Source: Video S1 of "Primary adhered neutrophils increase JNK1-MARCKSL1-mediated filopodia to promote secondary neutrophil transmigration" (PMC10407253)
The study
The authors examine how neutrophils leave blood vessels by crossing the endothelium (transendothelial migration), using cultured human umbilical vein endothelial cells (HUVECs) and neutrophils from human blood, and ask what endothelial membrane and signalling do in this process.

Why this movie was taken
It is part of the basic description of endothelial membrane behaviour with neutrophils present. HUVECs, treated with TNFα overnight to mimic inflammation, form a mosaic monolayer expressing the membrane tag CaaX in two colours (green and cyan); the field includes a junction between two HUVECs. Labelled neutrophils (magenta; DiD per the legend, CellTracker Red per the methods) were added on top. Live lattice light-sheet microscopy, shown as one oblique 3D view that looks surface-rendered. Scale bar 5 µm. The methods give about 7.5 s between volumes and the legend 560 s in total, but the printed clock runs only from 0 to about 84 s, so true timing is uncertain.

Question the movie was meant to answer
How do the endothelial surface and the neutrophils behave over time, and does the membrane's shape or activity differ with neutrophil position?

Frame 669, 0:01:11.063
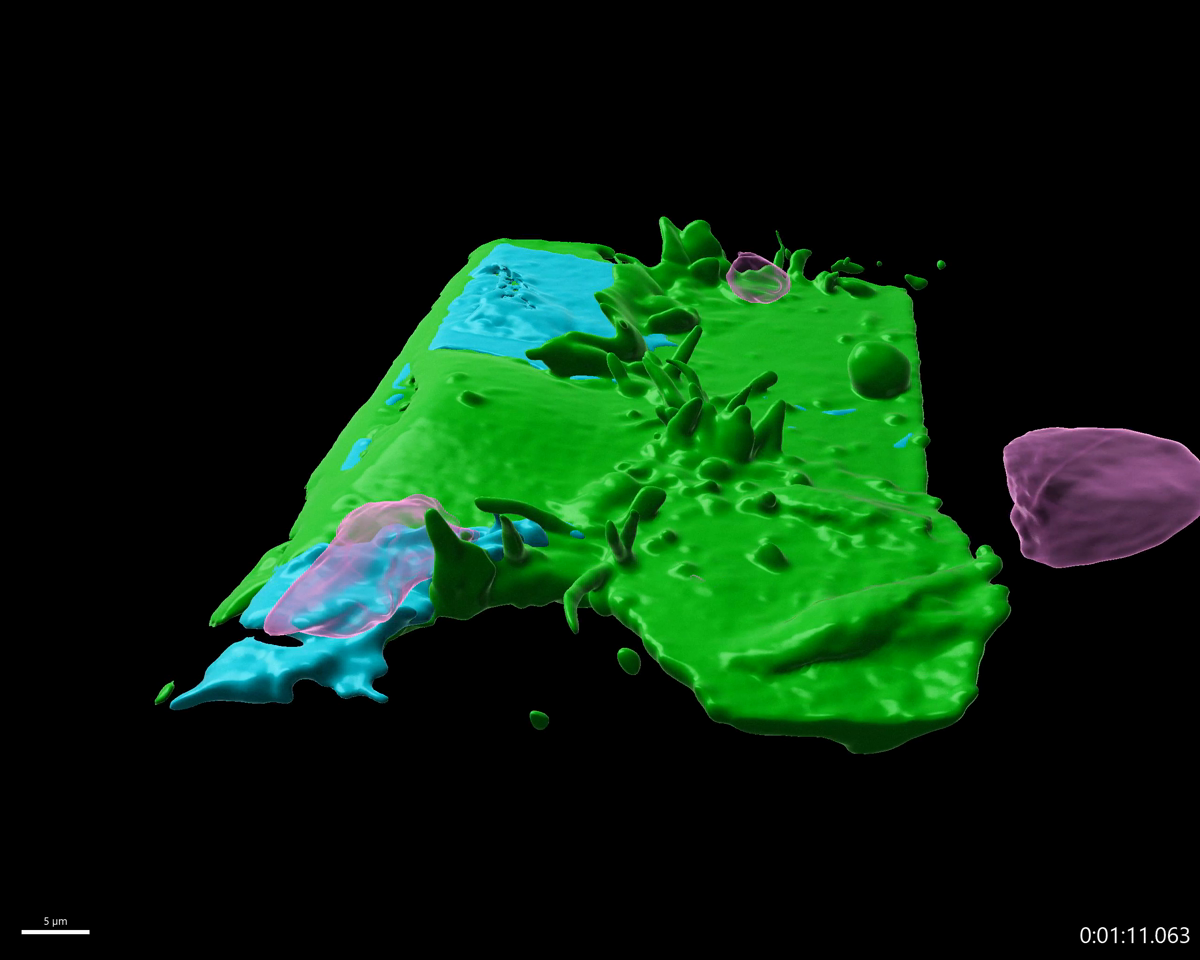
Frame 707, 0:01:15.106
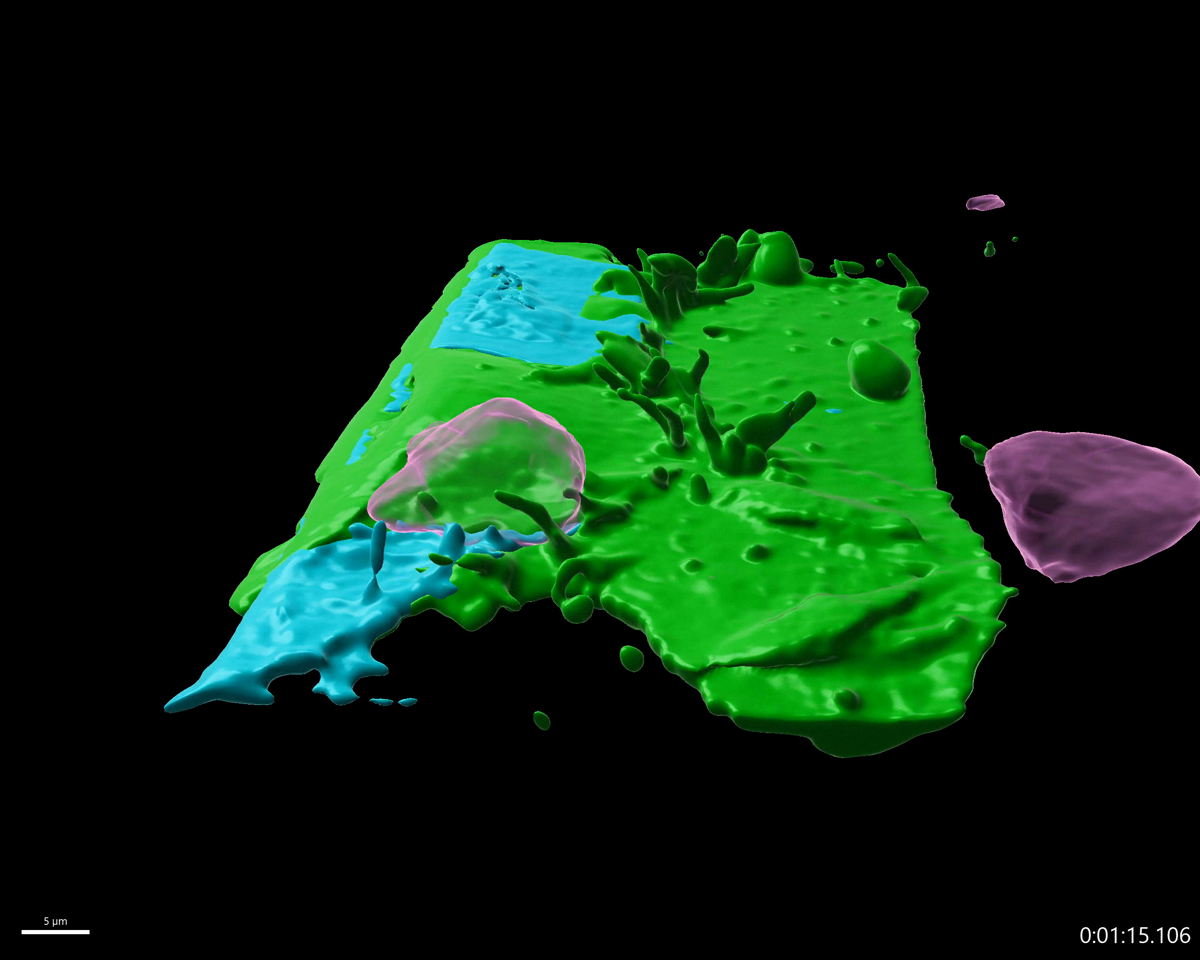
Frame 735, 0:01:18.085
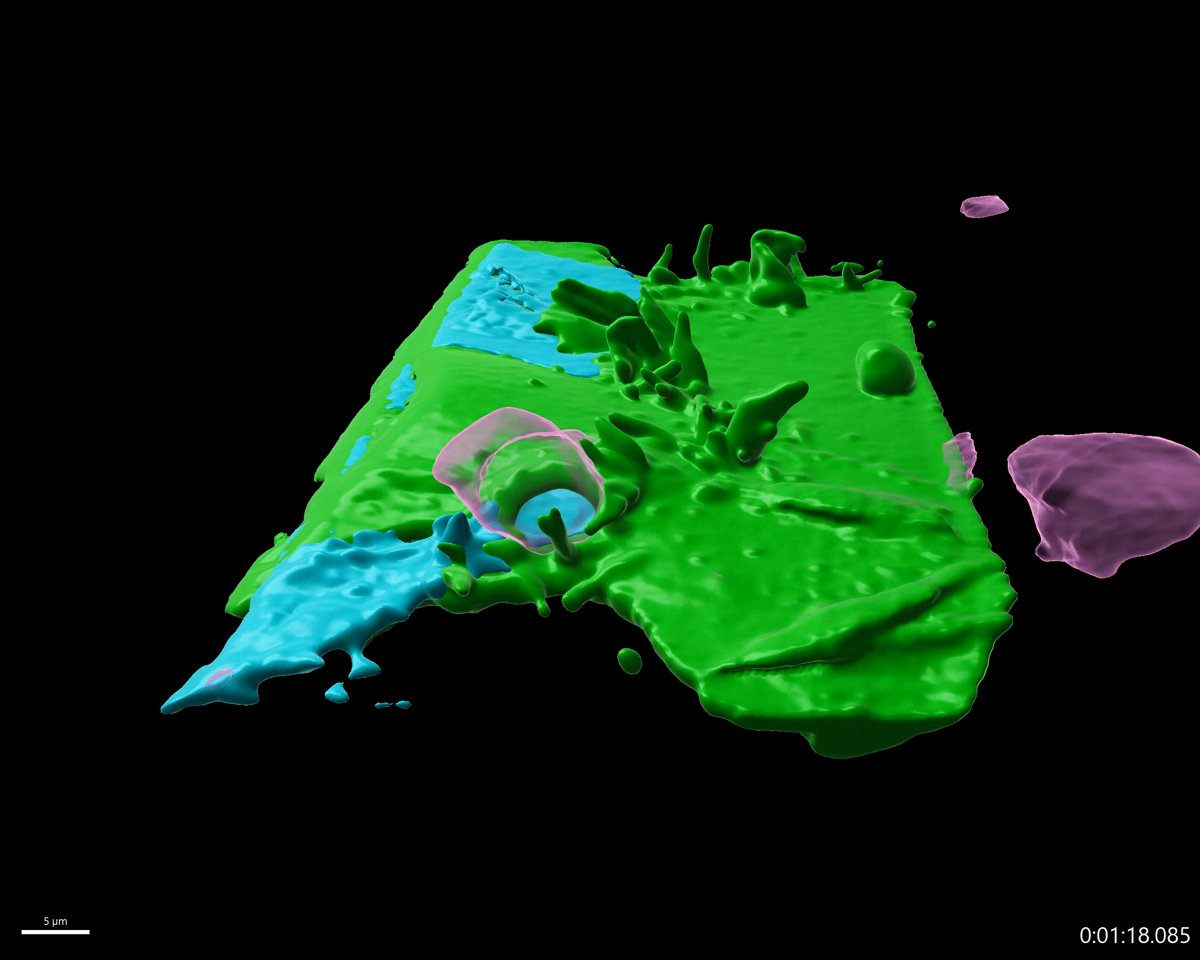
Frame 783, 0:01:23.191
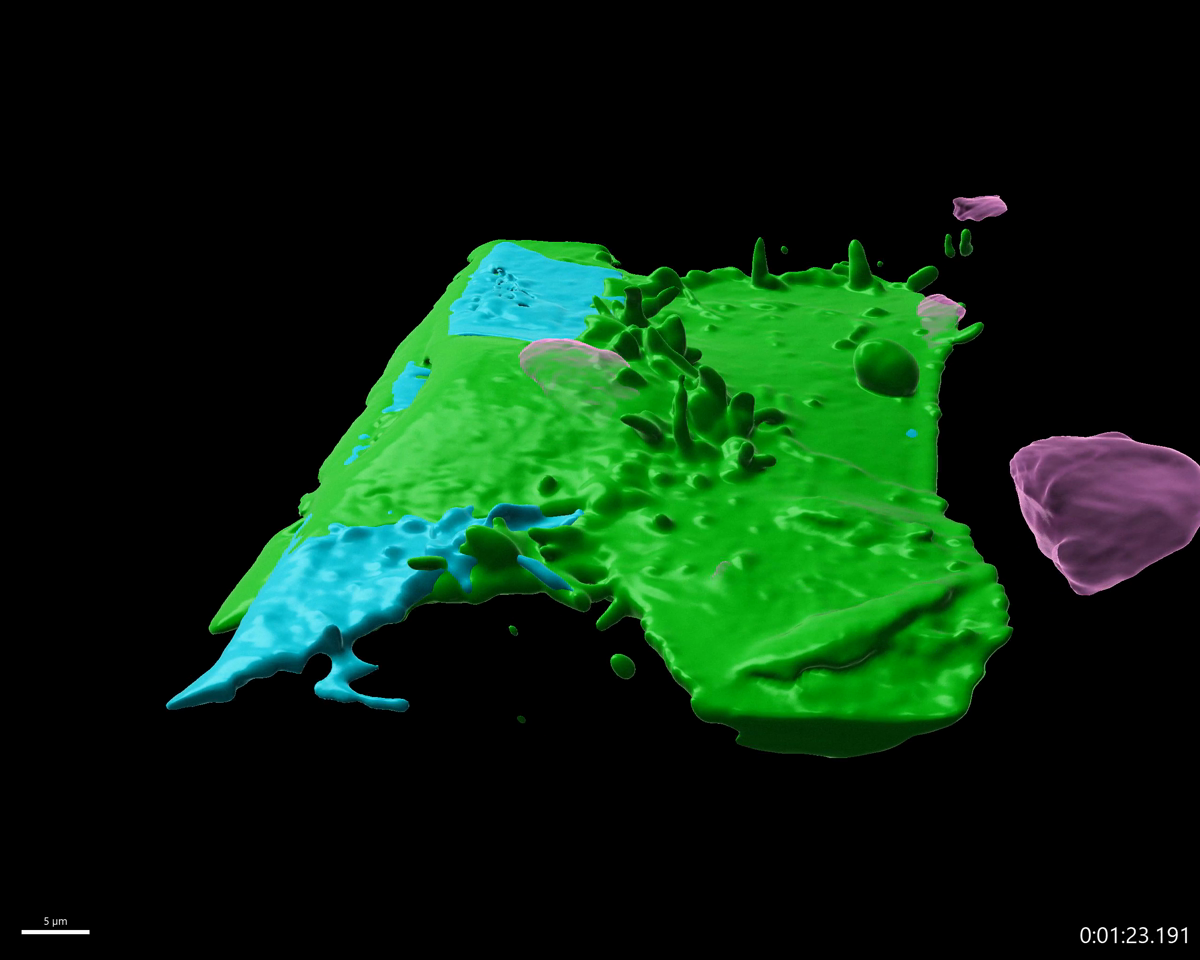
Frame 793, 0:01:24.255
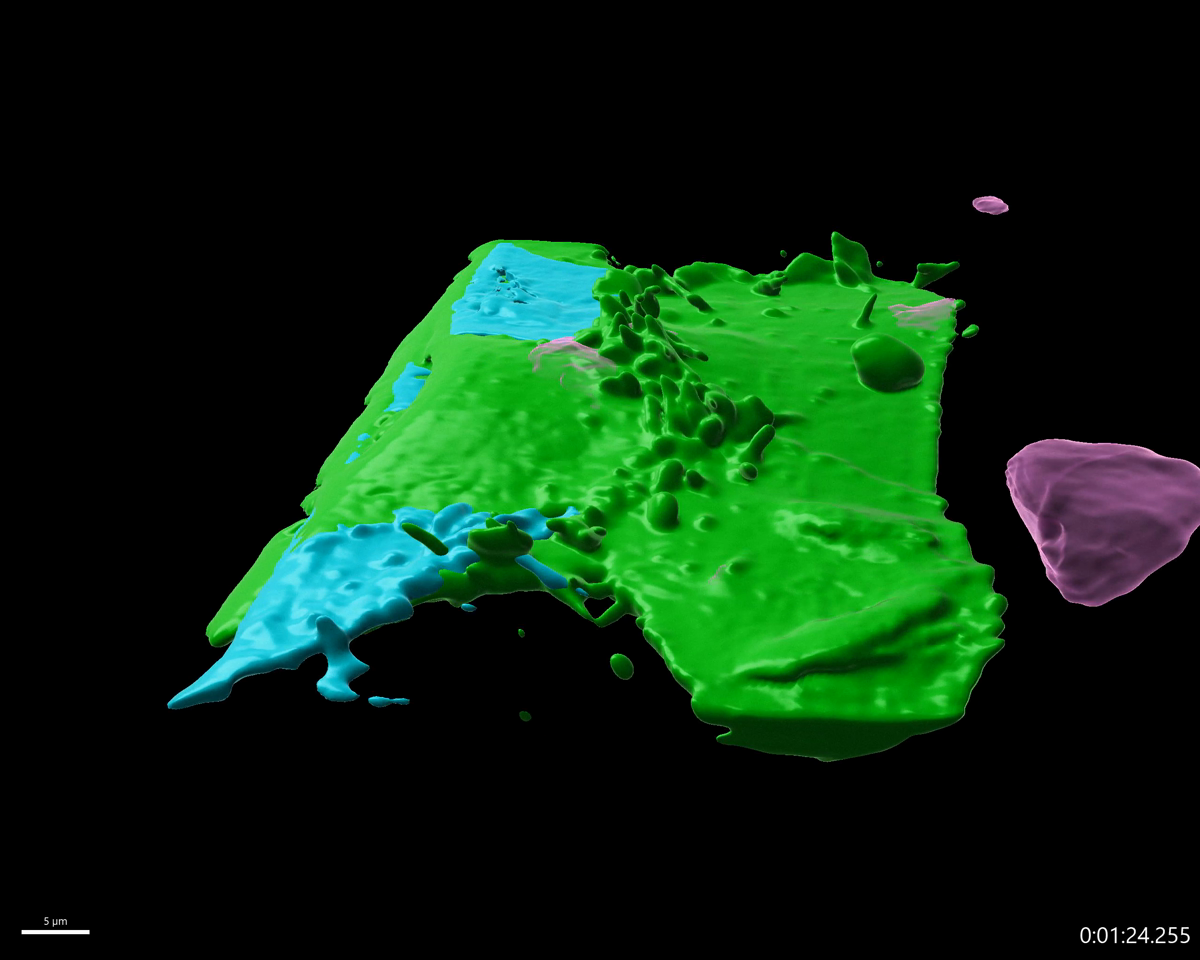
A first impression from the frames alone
The neutrophil may end up between two endothelial layers: the opening pierces the belt cell but its floor is intact other-tag HUVEC. At frames 735-747 the opening shows a continuous floor of the other-tagged HUVEC, with no hole in it. The neutrophil then travels as a flush patch toward the other-tagged neighbour and breaks into a crescent at that cell's border, with little further advance. Other-tag windows at the side margin, on the smooth lobe and in the belt suggest that HUVECs overlap widely here. The neutrophil may therefore have passed one layer and be crawling in an interendothelial cleft, with a second barrier still ahead. Neutrophils are known to pass under overlapping junctional membrane. A pause between two layers would be a separate step that a top view scores as completed crossing.

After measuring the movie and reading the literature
Neutrophil slips beneath one cell's junction edge
In one recorded crossing, a neutrophil slides through an existing border, under the edge of one endothelial cell and over the lip of its neighbour; whether it is then held between two cell layers cannot be seen in this movie.

What cannot be decided comes first. The claim needs the order in depth of green cell, neutrophil and cyan cell along the track, and a longer record. Neither is available: both movies are opaque surface views of one recording that ends at this moment. Whether the neutrophil lies between two endothelial layers is therefore untested.

What is seen is one crossing with a cyan floor, out of two crossings with a visible opening. The floor is present in both wide-open volumes and in both camera angles. It measures about 5.7 x 4.0 um in projection at frame 747. In S2 it meets dark green membrane at the back left, either its own edge or the inside of the roof, so an intact floor under the whole track is not established. The other crossing has a mostly green floor with a little cyan.

The opening does not look like a hole pierced in the middle of a cell. Cyan is exposed at the site in 33 of the 36 volumes before it opens and along the adjoining seam in 36 of 36, but in none of the 42 earlier volumes. It appears without a neutrophil in the local box in most of these, so it is not neutrophil colour. The green edge lifts off an existing cyan border, the neutrophil goes below, and the edge closes. Without a junction marker this is still an inference.

The stall is weak. The patch's projected gap to the far cyan border falls 58, 53, 36, 11, 4, 1, 1 pixels over seven successive volumes. It advances until the next-to-last volume. Against my reading, it ends at the border and moves only about 3 pixels in the last interval, while the first neutrophil's patch faded 53-150 pixels from that border. A border-related stop is thus possible, but it rests on one interval of about 7 s. The far cyan appears to overlie green, so passing under it would look the same.

The source paper shows these moments in Figure 1A without describing layer order, route or pause. The same group had reported that neutrophils cross underneath the protruding neighbour and continue below it, and that neutrophils beneath endothelium deform and progress little because of focal adhesions.

I judge ordinary passage under an overlapping junction edge about 75% likely for this one event, and a cleft between two layers about 12%. The cause of the final fading is untested.

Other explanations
1. Held in a cleft between two layers, second barrier ahead (about 12%). For: cyan floor; small cyan windows at the side margin; near-standstill at the border in the last interval. Against: still advancing until 787; possible floor edge inside the opening; the first crossing's patch also faded, away from the border. The far cyan appears to lie over green (green visible through holes in it), so the patch may simply pass under it. Untested: sections and a longer record.

2. Transcellular pore through the green cell (about 8%). For: the rim looks nearly complete in main at 747 and in 3 of 36 earlier volumes no cyan is above threshold at the exact site. Against: cyan along the seam in 36 of 36. No VE-cadherin marker, so untested.

3. Rendering or colour artefact (about 5%): surface thresholds, or neutrophil dye in the second HUVEC channel (legend DiD; Methods CellTracker Red with mScarletI). Against: cyan is there without a neutrophil (28 of 36 pre-opening volumes), and 0 of 42 early volumes show it although neutrophil pink covers the site in many of them. Raw channels are needed to close this. The pink patch's outline and 'crescent' are threshold-dependent whichever reading holds.

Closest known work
Nearest, opened (passages): PMC8437435, eLife 2021, same group, same kind of two-colour lattice light-sheet mosaic. Neutrophils cross by migrating underneath the protruding endothelial cell and continue crawling beneath it; protrusions are asymmetric; later neutrophils reuse the site. Same: passage under one cell's edge. What is left as new: only a possible halt between two layers, which this movie does not show.

PMC8167051, Front Immunol 2021, opened (passages): Figure 1E legend (image not seen) describes apical, mid-diapedesis and basolateral stages in green/turquoise HUVECs; neutrophils beneath endothelium deform and make limited net progress around focal adhesions. An ordinary reason for an irregular, slow patch.

Abstracts only: PMC9715433, stepwise crossing of endothelium then fibroblastic reticular cells; PMC3608600, endothelium then pericytes. Both concern a second barrier of another cell type.

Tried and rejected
Using S2 to look beneath the green lobe: not possible, surfaces are opaque. First-crossing patch area in S2: the mask included other neutrophils, not used. Patch-to-border gap in S2: reaches 1 px already at 757 because the grazing angle projects patch onto border, so it neither supports nor refutes an arrest. My first cyan-region hole count at 747 was not zero (Euler -4 main, -1 S2); I attribute this to pink lines crossing the mask, but did not prove it, so I do not claim a hole-free floor. Seven literature searches gave no paper on a pause between two endothelial layers; they cover open titles and abstracts only.

